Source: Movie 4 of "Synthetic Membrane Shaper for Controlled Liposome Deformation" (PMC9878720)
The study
The authors make cell-free liposomes by letting water-in-oil droplets sink through an oil/water interface into a hyperosmotic outer solution. Small cross-shaped DNA assemblies (nanostars) and cholesterol-linked DNA oligos (chol-oligos) can be added to attach to the membrane. They study liposome shape and protein binding at membrane necks. A dumbbell here means two lobes joined by a neck.

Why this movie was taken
It is the comparison condition, a dumbbell prepared by the same gentle method but without chol-oligos or nanostars. It is a time series of a single confocal plane, 1 image per second, 103 frames. There is one panel. The yellow signal is presumably fluorescent membrane lipid (the caption does not state the colour for this movie). No scale bar or clock is visible in the frames supplied.

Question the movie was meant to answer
What shape do the lobes of a dumbbell have without the DNA constructs, and how does that shape behave over time?

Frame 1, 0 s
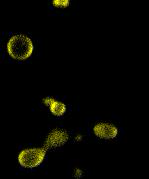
These are cell-free liposomes: closed lipid bilayers around a watery core, with no cytoskeleton, motors or proteins to shape them. Bilayers bend easily but barely stretch, and water crosses them far faster than solutes do. The hyperosmotic outer solution therefore draws water out, leaving each vesicle with more membrane than a sphere needs. That spare area can be stored as an elongated shape or as two lobes joined by a neck, with bending energy and the area difference between the two leaflets selecting the form. This movie, if correctly matched to its file, asks what lobes do without chol-oligos or nanostars on the membrane.

At the start, the population is mixed. The presumed lipid dye outlines one nearly circular vesicle, consistent with little spare area, while another vesicle is oval and so probably deflated. The largest dumbbell has one lobe drawn into a teardrop that tapers into a narrow neck, rather than a sphere pinched off sharply. Its partner lobe is dim and filled in, probably because the confocal plane grazes its membrane, so its true shape is uncertain. A smaller pair nearby, one rounded lobe with a fainter bud, may be a second dumbbell or merely two touching vesicles. One frame cannot show whether these shapes are stable or fluctuating.

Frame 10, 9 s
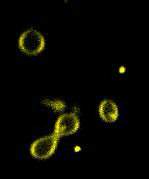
The large dumbbell has tilted into the focal plane rather than changed its basic form. At 1 s its neck drops out of sight and the lobes look like two separate patches, yet by 2 s the neck joins them again, so a neck missing for one frame is not fission. Its partner lobe turns from a filled patch into a hollow outline by about 6 s, which supports the earlier reading that the plane was grazing its membrane. Both lobes are now teardrops whose walls run smoothly into a short neck. Without a constricting coat, the bilayer probably spreads the bend over this taper, with enough spare area to keep the lobes from being tense spheres. The far lobe looks rounder at 9 s, but thermal undulation and a changing section through it are hard to separate. Whether the neck is still open is below what this image resolves.

The oval vesicle changes orientation and outline within seconds, fitting tumbling plus soft fluctuation. The round vesicle stays nearly circular, but faint membrane stands off its rim at 3–7 s, so it may carry a tubule or small bud. It and the dumbbell shift together, suggesting shared drift. The smaller pair stays together, so its parts are probably linked. A small vesicle or lipid particle, already faint beside the far lobe at the start, touches it at 4 s and stands clear at 5 s, so passing contact is likelier than a tether.

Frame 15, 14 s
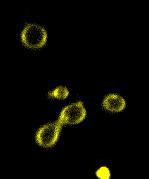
The dumbbell is behaving as a soft, fluctuating membrane whose lobes reshape while the neck connecting them persists. From 9 to 14 s both lobes shift between rounder and more tapered outlines and swivel relative to each other about the neck. This suits a deflated bilayer with low tension, where thermal energy and flow can bend the wall, though rotation through the plane contributes. At 10–12 s membrane also crosses the neck end of the far lobe, as a tilted section through the tapering wall or a brief fold would show. Neither fission nor merging of the lobes is visible.

The far lobe shows a small peak at 11 s on the side facing the small pair and again, elsewhere on its rim, by 14 s, possibly a bud or tether. A bright lipid particle overlaps this lobe at 11 s and is gone by 13 s without lasting deformation.

The round vesicle's thin projection returns, joined to the rim, at 10–12 s and then leaves view. If it is a tubule, this vesicle may hide spare area there, so its circular outline alone was weak evidence for little excess membrane. The small pair's bud vanishes at 12 s and returns by 14 s, supporting a physical link.

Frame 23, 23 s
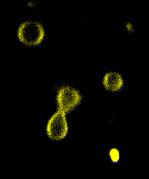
The dumbbell keeps its neck while the soft lobes continue to change outline around it. Both lobes taper smoothly into the neck at 18–19 s. By 23 s the pair has swung round, the near lobe is a clear teardrop and the far lobe is broader and more angular. Its hazier interior means the plane partly grazes it, so some of that change is probably tilt. The far lobe's peak is gone by 18 s, suggesting a passing fluctuation or contact rather than a stable bud.

The oval vesicle flattens, tilts, then looks nearly circular at 23 s. That circle is narrower than the earlier long axis, which weakly favours a tumbling elongated vesicle seen end-on.

The small pair appears stretched against the far lobe at 20 s and has left view by 23 s. The lobe does not visibly enlarge, so loss from focus is likelier than fusion. A faint patch recurs beside the round vesicle and rides with it, perhaps part of the suspected tubule.

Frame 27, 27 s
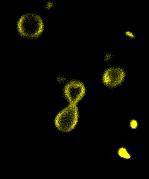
The dumbbell's far lobe is still soft enough to be drawn into points, yet it relaxes within a second or two while the neck persists. Peaks stand out on its outer rim at 24 s. By 25 s it has two corners, one ending in a small knob. By 27 s the optical section shows a smaller, smooth teardrop, with a faint patch just off the rim. The patch lies on the side where the small pair faded from view at 20–23 s, so that pair, now mostly outside the plane, is a strong candidate for it; touching or sticking to the lobe, it could also pull out the knob. A bud or short tubule of the lobe's own membrane remains possible. The near lobe stays a teardrop throughout. The neck's apparent width hardly changes from 25 to 27 s, so there is no sign of constriction.

A faint streak extends from near the round vesicle toward its companion patch at 26 s, strengthening the tubule idea. The oval vesicle alternates between flattened and rounder outlines each second, and its circle at 25 s is wider than at 23 s, so the end-on reading now looks too simple; fluctuation or changing focal height probably contributes.

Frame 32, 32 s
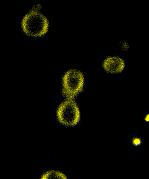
The dumbbell still does not settle into one lobe shape: its soft bilayer keeps trading taper for roundness while the neck holds the lobes together. The near lobe is oval at 29 s, a long teardrop at 30–31 s and shorter and rounder by 32 s. The far lobe turns angular at 29 s, then becomes a rounder oval. By 32 s the neck dims and haze surrounds the neck side of the far lobe, so the neck probably lies partly out of the plane; its apparent broadening need not mean it opened.

The faint patch off the far lobe at 27–28 s gives way to a corner on the same side at 29 s. An attached bud or tubule would do this, but so would the small pair touching the lobe from just outside the plane. The round vesicle gives stronger evidence for a tubule: its companion patch stretches into a streak and meets the rim at 31–32 s, as a flexible tubule swinging into the plane would. A small attached vesicle remains possible. The oval vesicle has a similar faint companion, intermittently touching it, so stored spare membrane may be common here.

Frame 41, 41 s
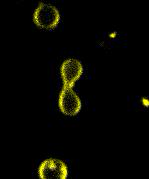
The dumbbell keeps its two-teardrop form for the whole interval, so the uncoated bilayer seems to fluctuate around this shape rather than drift toward two tight spheres. The neck's haze gives way to a sharp crossing by 33–35 s, supporting tilt over opening. Lobe outlines still vary, with the near lobe rounder at 38–39 s and tapered again by 41 s.

A bright patch moves about the neck region. It lies inside the far lobe at 33–34 s, with a second patch at the neck at 34 s, then beside the neck at 36–38 s, across it at 39 s and on its opposite side at 41 s. Folded membrane at the neck could do this, as could a small bud or tubule moving around it, perhaps the structure suspected on the far lobe. It is not evidence of constriction.

The round vesicle's projection stays joined to its rim through 39 s, making a tubule more likely. The oval vesicle becomes a filled patch, then fades, as expected if it leaves the plane rather than bursts. A vesicle at the field's edge bears a small outward projection at 34 s and a corner at 36–38 s. It also shows membrane inside its outline from 35 s, brightest at 41 s, possibly an inward fold or enclosed vesicle.

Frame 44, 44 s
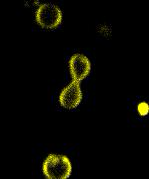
The dumbbell keeps its two soft teardrops while its whole axis swings and the lobes pivot slightly about the neck. The bright patch beside the neck has gone by 42 s, leaving a clean, sharp crossing, so it was not fixed in that section. At 43 s a patch appears inside the lobe nearer the round vesicle and has mostly faded by 44 s. A brief wall fold, a tilted section or the suspected mobile bud could each explain this.

The vesicle at the field's edge keeps its internal membrane against the same side of the wall, but that membrane shifts along it each second. By 44 s there are two patches flanking a flattened, notched stretch. An inward fold would do this, and so would two separate attached deposits; a freely enclosed vesicle is less likely. The round vesicle's projection vanishes at 42 s, and patches reappear beside its rim at 43–44 s, as a flexible tubule moving through the plane would.

A very bright, filled particle shows a larger section at 44 s than at 42 s. It is probably a lipid–oil remnant of the preparation moving into focus, rather than a growing vesicle.

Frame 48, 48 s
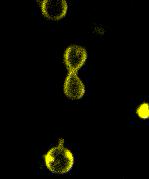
The dumbbell keeps its two-teardrop shape while thermal motion and flow swing its lobes into line, so the uncoated bilayer still bends freely without giving up the neck. The lobes start bent across the neck at 44–45 s and lie almost end to end by 47–48 s. Meanwhile the lobe nearer the edge vesicle fills with haze at 45–46 s and the whole dumbbell looks nearly a tenth shorter by 47 s, as expected if it tilts out of the plane. The neck looks broad at 47 s and crosses sharply a second later, again more like tilt than opening or closing. The lobe nearer the round vesicle shows inner membrane on one side at 45 s, little at 46 s and a patch again at 48 s, so a recurring fold or attached small bud now seems likelier than a single fluctuation.

The notched edge vesicle becomes smoothly circular by 47–48 s yet keeps bright membrane against its wall, which weakens the inward-fold reading; attached small vesicles or lipid clumps fit as well. A faint spot lies off its rim at 46 s, and an outward projection, probably a tubule or bud, joins the rim at 47–48 s, recalling the smaller one at 34 s. The bright particle's section shrinks at 45 s, then enlarges, supporting movement through focus over growth.

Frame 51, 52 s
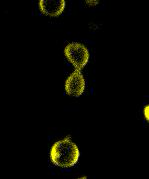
The dumbbell keeps its neck while its lobes stretch, swivel and relax, as expected of a deflated bilayer with no coat to stiffen it. At 50 s the lobe nearer the round vesicle is a slim teardrop drawn out along a long, gradual taper. By 52 s the same lobe is broad and leans the other way, and the neck is again a short, sharp crossing. The partner lobe's hazy interior at 50 s suggests tilt contributes, but a slimmer lobe joined to a longer taper also fits membrane redistributing between lobe and neck region. The patch inside the lobe nearer the round vesicle is gone by 49 s.

The notched vesicle's projection is faint at 49–50 s and clearer at 52 s, at a new angle but from about the same part of the rim. That fits an anchored, flexible tubule swinging through the plane. One of its two bright wall deposits is gone by 49 s, while the other persists as the outline stays circular. Separate attached lipid or small vesicles therefore remain likelier than an inward fold.

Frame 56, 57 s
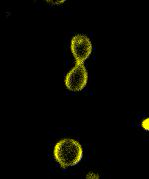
The dumbbell keeps its two-lobed form through another cycle of soft reshaping, with no sign that the uncoated lobes are settling into spheres. They lie end to end as matched teardrops at 53 s. The lobe nearer the notched vesicle is small and round at 54 s, then is an obliquely leaning teardrop from 55 s on. A patch sits beside the neck at 54 s, a bright spot appears on the outer wall of the lobe nearer the round vesicle at 55 s, and a bud-like bump is at the neck at 56 s and gone by 57 s, when the crossing itself is bright. The same place showing a bump repeatedly favours a small bud or tubule attached near the neck, moving through the plane. The spot on the outer wall of the other lobe is probably a second structure or a passing fold.

The notched vesicle's projections now emerge from different parts of its rim: opposite sides at 54 s, a new angle at 55 s, and the far side at 57 s. My single anchored tubule therefore looks too simple; several attached structures, or rotation of the vesicle, fit better. Its wall deposit fades by 57 s, as rotation would also allow.

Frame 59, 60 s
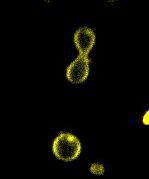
The dumbbell's two lobes stay joined, despite looking almost separated at 58 s. There the neck dims to a faint gap while the lobe nearer the round vesicle fills with haze. By 59 s a slim neck links the lobes again, and by 60 s it is a broad, smooth taper. Fission and re-fusion within a second is very unlikely for bare bilayers, so the neck probably tilted out of the plane, as it did at 1 s. Its apparent width is therefore a poor measure of constriction. The lobe nearer the notched vesicle straightens into an upright teardrop at 58–59 s, then leans again, as a soft, pivoting lobe would. A faint spot beside the neck at 60 s again fits a small attached bud.

The notched vesicle's projection is gone at 58–59 s, and by 60 s another appears on the opposite side with a wall patch, supporting rotation or several attached structures. The bright particle is angular at 58 s and rounder at 59 s, so a tumbling lipid clump now seems likelier than a smooth oil droplet.

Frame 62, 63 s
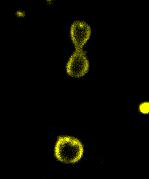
The two lobes seem to trade length across their persistent neck, but the exchange is small. At 61 s the lobe nearer the notched vesicle is short and broad and its partner long. At 62 s the near lobe is a slim teardrop and its partner nearly round, and by 63 s both are teardrops of similar length. The dumbbell's total length barely changes, so whole-body tilt explains this poorly. However, the narrowest point moves by less than a tenth of that length, and the near lobe's interior is hazy at 61 s, as when the plane grazes it. That lobe tilting by itself is therefore at least as likely as membrane sliding through the neck. A bump at the neck shoulder at 61 s and a faint patch there at 63 s again favour an attached bud.

The notched vesicle's projection rises beside its wall patch at 62 s. By 63 s that side is thick and drawn into a corner, suggesting that patch and projection belong to one attached membrane structure, perhaps a folded tubule. The bright particle is round when it re-enters the field at 63 s, so an oil-rich droplet is plausible again.

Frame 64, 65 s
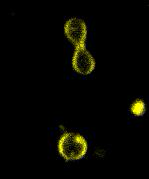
The dumbbell bends at its neck into a shallow S, which the bilayer probably allows because both lobes are soft and the neck is a flexible joint. The lobes lie nearly end to end at 63 s. By 65 s they sit to opposite sides of the neck, the far lobe rounder and the near lobe oval and leaning. The patch at the neck shoulder shifts toward the far lobe at 64 s, and by 65 s the neck itself is broad and bright. An attached bud lying across it, or a tilted section through its walls, would explain this without the neck opening. The far lobe's inner spot blurs at 64 s, and a faint membrane streak crosses its interior at 65 s, again a fold or grazed wall.

The notched vesicle's projection extends from one side by 65 s while its bright wall patch lies elsewhere on the rim, so my reading of a single folded tubule now looks wrong; separate attached structures fit better. The bright particle loses its round outline at 65 s, leaving droplet or lipid clump unresolved.

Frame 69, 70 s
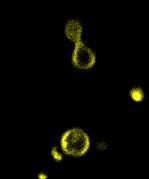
The dumbbell's lobes now tilt separately about their shared neck, so the uncoated membrane there still works as a soft hinge. At 66 s both are end-to-end teardrops meeting at a sharp crossing. From 68 s the far lobe becomes a dim, filled patch while its partner stays hollow, as expected if only the far lobe swings until the plane grazes its membrane. The neck nearly fades at 69 s and is clear again at 70 s, again better explained by tilt than by fission. The bump at the near lobe's shoulder returns only at 67 s, which still fits a small attached bud.

The notched vesicle's bright wall patch lies clear of the rim, inside the outline, by 69 s and is gone at 70 s. My preference for separate deposits on the wall now looks too narrow: an enclosed small vesicle, lipid clump or inward bud is at least as likely. Its outer projection is joined to the rim at 66 s, then fades in and out. Lipid fragments drift close at 69–70 s without visible fusion.

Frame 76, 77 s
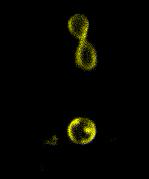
The dumbbell's bare bilayer still holds two soft lobes on one neck, with no drift toward tense spheres. The far lobe regains a hollow outline by 72–73 s, supporting the reading that the plane was only grazing it. It looks round at 74 s, with membrane across its neck side, then a teardrop at 76 s and rounder again by 77 s. A tilted section through the neck or a brief fold could explain the extra membrane. The near lobe stays a teardrop before narrowing to a slim oval, so shape still fluctuates within seconds.

The notched vesicle regains an internal patch at 74 s, which projects into the lumen at 75 s and stays beside the same stretch of wall through 77 s. This modestly favours an inward bud or tethered inclusion over a freely drifting one. A lipid fragment touches its rim at 71 s and separates by 72 s, without visible fusion. Faint material lies on both sides. The patch on one side is where a small vesicle came into focus at 68 s, so it is probably that vesicle, now outside the plane. The material on the fragment's side is probably the same loose lipid, not a tether.

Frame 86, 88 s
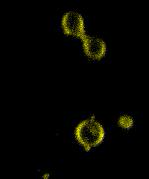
The dumbbell keeps two soft lobes on one neck while its axis swings over, and the neck again acts as a hinge. Two teardrops meet at a sharp, bright crossing at 79 s. A bump sits beside the neck at 80 s, a patch lies inside the far lobe's neck end by 82 s, and membrane still crosses there at 86 s. An attached bud or fold moving around the neck could produce this sequence, as could tilt. By 88 s both lobes look rounder, but total length hardly changes and such outlines have come and gone before, so this is not evidence of tightening.

The notched vesicle's inner patch fades by 79 s, returns on the same side at 81 s and is a wedge joined to the wall by 84 s, strengthening the inward-bud or tethered-inclusion reading. Its thick wall arc runs into an outward projection at 79 s, so these two may be one structure after all. Two projections on roughly opposite sides at 88 s favour several tubules or buds.

The small neighbouring vesicle comes into focus with a hollow section at 82–86 s. It shows no visible link to the notched vesicle, so it is probably separate.

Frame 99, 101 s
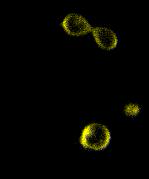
By 101 s the dumbbell still has two soft teardrops on one neck, so the bare bilayer probably fluctuates around this form rather than settling into spheres. The rounder lobes at 88 s do not last: the far lobe flattens at 92 s, narrows by 97 s and broadens again, while the lobe nearer the notched vesicle draws into a long taper at 99 s. By 101 s both taper to a sharp crossing. A patch inside the far lobe comes and goes from 90 s, as a fold, bud or grazed wall would, and a small point stands on its outer tip at 101 s. The point could be a bud or a brief fluctuation. Tilt still contributes, and whether the neck is open remains unresolved.

On the notched vesicle, the outer projection shifts around the rim from 90 to 99 s, while inner membrane appears on the opposite side and then, by 101 s, beside the thick wall arc. This weakens my single tethered inclusion; several structures, or rotation in three dimensions, fit better. The small separate vesicle is hollow at 90–92 s and filled afterwards, as expected if it leaves its equatorial plane.

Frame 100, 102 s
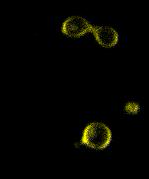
The dumbbell's bare bilayer is still reshaping within a single second, with no sign of a settled shape. The far lobe stretches into an oval lying along the dumbbell's axis, while the lobe nearer the notched vesicle becomes almost round beside a longer, broader-looking neck. Redistribution of spare membrane or a small tilt could each do this. The point on the far lobe's tip has blunted, though that end of the wall stays bright. One frame cannot tell a fluctuation that relaxed from a small bud that dipped out of the plane. So far, lobes without DNA constructs appear soft and changeable, most often teardrops, on a lasting neck.

The notched vesicle's thick wall arc draws into a sharp corner, with a faint spot just beyond it. A tubule rooted there and dipping out of the plane would explain both, though a nearby lipid fragment is possible. The inner membrane beside the arc persists but is fainter.

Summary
These liposomes are bare lipid bilayers that bend easily but barely stretch. Water leaving into the hyperosmotic outer solution probably gave some of them more membrane than a sphere needs. Bending energy and leaflet area difference then select the shape, and heat and flow disturb it. The main dumbbell has one tapered and one dim, grazed lobe at 0 s, and two hollow lobes by 6 s. From then on, its lobes change outline within a second or two and pivot about the neck: a long taper at 50 s becomes a broad, leaning teardrop at 52 s, and the dumbbell bends into an S at 65 s. The neck fades at 1, 58 and 69 s but returns within about a second, so tilt out of the plane is likelier than fission. At the last frame, about 105 s, the lobes are still joined and still changing. Nearby rounder vesicles intermittently show attached membrane projections, and no fusion or fission is visible.

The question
Largely answered for this one dumbbell. The lobes are most often soft teardrops whose walls run smoothly into a neck (18–19, 41, 52, 53 and 101 s), but they also become oval, angular or nearly round (25, 74, 88 and 102 s). Their traced outlines are typically about 1.2 times as long as wide, against 1.02 for the round vesicle. They show no lasting drift toward spheres, and the neck persists to 105 s. In the next movie in the file order, described as made with nanostars and chol-oligos, the lobes are nearly round (ratios of 1.06–1.15) and keep that form while their chain flexes. This contrast supports the file match and suggests the constructs round the lobes. With so few examples, it does not prove it. Tilt limits the answer: the 70 s frame shows one grazed, filled lobe beside a hollow one. A single plane cannot separate rotation from reshaping or show whether the neck is open.

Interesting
The lobes may exchange membrane. At 61–63 s they seem to trade length, but the shift is under a tenth of the dumbbell and one lobe is grazed, so confidence is low. In another movie of the paper, one lobe of a two-lobed vesicle is bleached and its membrane signal climbs from about a tenth of its partner's to roughly three quarters, so lipid can pass through such a neck there. Bleaching one lobe here, with an encapsulated dye, would test both lipid and content exchange.

The taper may mean an open neck. In other work, closed-neck dumbbells consist of two spherical segments, and lowering the spontaneous curvature reopens the neck (PMC7021675). Lobes that run smoothly into a neck would fit weak curvature preference, but this is a guess. Slight leaflet asymmetry from the preparation could still favour two lobes, since small differences change vesicle shape strongly (PMC9224789). Varying the sugar or lipid asymmetry while measuring the neck in three dimensions would test it.

Nearly circular vesicles may hide spare membrane in tubules or buds. Projections meet the rim at 32 and 52 s, and a sharp corner forms at 102 s. A point on the dumbbell's outer tip, seen at 101 s and blunted at 102 s, is back at 103–105 s, which favours a small attached structure there over a passing fluctuation. I am moderately sure such membrane is attached, less sure it is tubular. Gentle reinflation should pull tubules back into the wall; attached clumps would stay.

